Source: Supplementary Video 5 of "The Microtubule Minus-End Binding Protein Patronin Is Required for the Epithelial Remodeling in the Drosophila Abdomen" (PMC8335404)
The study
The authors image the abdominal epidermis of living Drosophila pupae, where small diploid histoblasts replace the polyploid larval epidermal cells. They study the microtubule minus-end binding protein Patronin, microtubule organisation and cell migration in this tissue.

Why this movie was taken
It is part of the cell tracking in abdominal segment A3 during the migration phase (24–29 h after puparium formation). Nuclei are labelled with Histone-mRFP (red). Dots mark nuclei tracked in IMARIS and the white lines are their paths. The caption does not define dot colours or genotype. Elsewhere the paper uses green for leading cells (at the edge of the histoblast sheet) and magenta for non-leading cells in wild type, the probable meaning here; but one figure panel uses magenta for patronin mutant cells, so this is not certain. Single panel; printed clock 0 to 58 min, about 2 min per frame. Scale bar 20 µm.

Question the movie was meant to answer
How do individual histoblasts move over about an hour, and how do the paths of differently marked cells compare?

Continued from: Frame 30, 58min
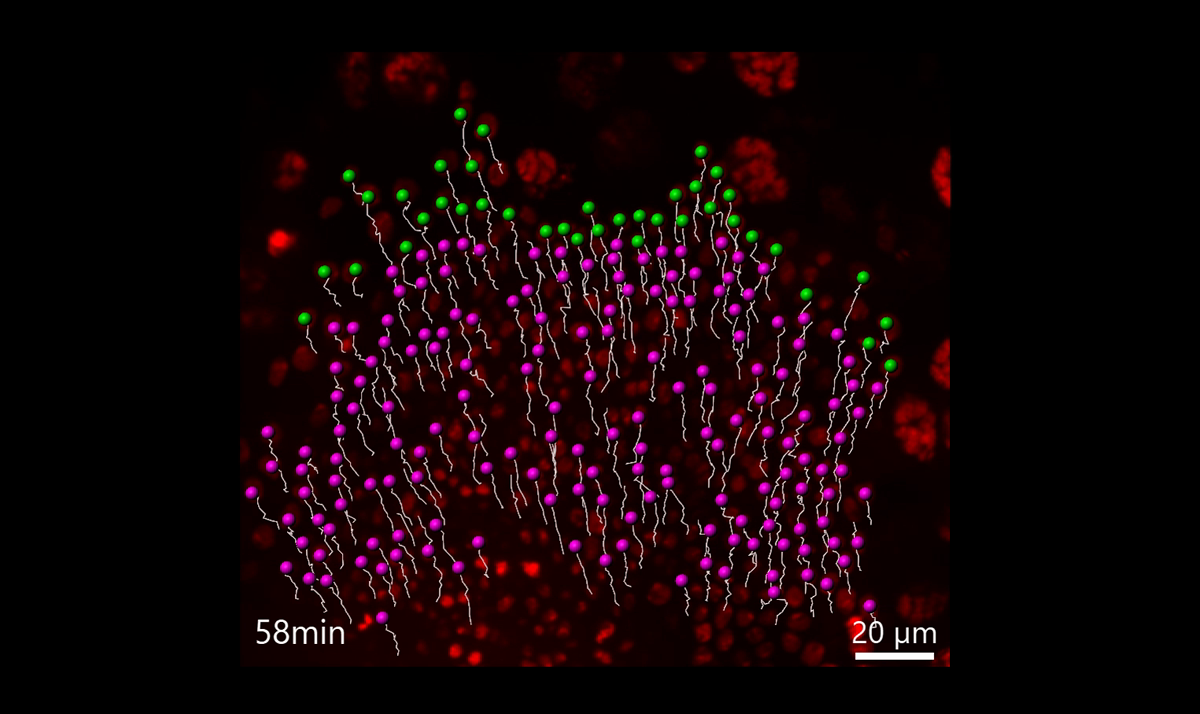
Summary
The pupal abdominal epidermis replaces itself as small histoblasts divide and spread into territory held by large polyploid larval cells. From other work, leading cells crawl on actin-rich protrusions, followers stay joined by junctions, and larval cells constrict, are extruded and die, but also migrate with lamellipodia of their own (PMC3314956). Here, Histone-mRFP shows only the resulting nuclear movements.

At 0 min, files of histoblasts already reached between larval nuclei. Over the first 6 min cells near the mid-front moved at about 0.5 µm/min and deep cells at about 0.3; by 12 min the deep cells had nearly caught up, while flank cells fanned outward. The sheet then kept advancing to 58 min, with mid-front nuclei covering about 28 µm. Its front slowed to about 0.4 µm/min at 26–42 min, surged to nearly 0.6 at 42–50 min, then eased. Many larval nuclei moved with the sheet. A few were probably lost: a dense nucleus at one flank shrank to about 5 µm and vanished by about 16 min, the one beside it faded by about 26 min far beyond the general dimming, and one near the opposite side file broke into clumps, faded, and was followed nearby by a compact bright body. Probable histoblast anaphases at about 26, 34 and 52 min show that growth continued during migration.

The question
Individual histoblasts move steadily and persistently toward the larval territory, with small wiggles and bursts, along nearly parallel paths in the middle and diverging paths at the flanks. The 26, 42 and 58 min frames show this best. Both marked sets share direction and speed: over the hour, probable leaders end less than 1 µm ahead of nearby followers on median, with headings a few degrees apart. Position explains more of the difference than marking does. The movie therefore answers clearly how cells move, but only partly how the sets compare: dot meaning and genotype are undefined, no control is shown, and some markers appear or disappear. By 58 min the drawn paths cover only about the last half hour, so their lengths understate total travel. Patronin's role cannot be judged.

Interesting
First, the larval nucleus in the recess between files moved nearly 30 µm, staying 10–15 µm from the nearest tracked histoblast, while a flank larval nucleus moved about 6 µm. Pushing, shared traction or the larval cells' own migration could explain this. I am confident of the movement, not its cause. Laser cuts between the tissues, with membrane labelling, would test coupling.

Second, invading tips surge at different times, and neighbouring larval nuclei often speed up with them. Larval contacts may yield intermittently. I am moderately sure of the association. Imaging actin, E-cadherin and myosin together could show whether protrusion or junction release comes first.

Third, the sheet stretches modestly from back to front: in the centre, cells near the front advanced about 28 µm in the hour and those more than 70 µm behind about 23 µm. The lag built up when the rear started slowly and during the 42–50 min surge. Division behind the front might supply cells as this happens. I am moderately sure of the difference, not of its cause. Cell outlines, plus a timed block of mitosis, could separate growth from crawling.

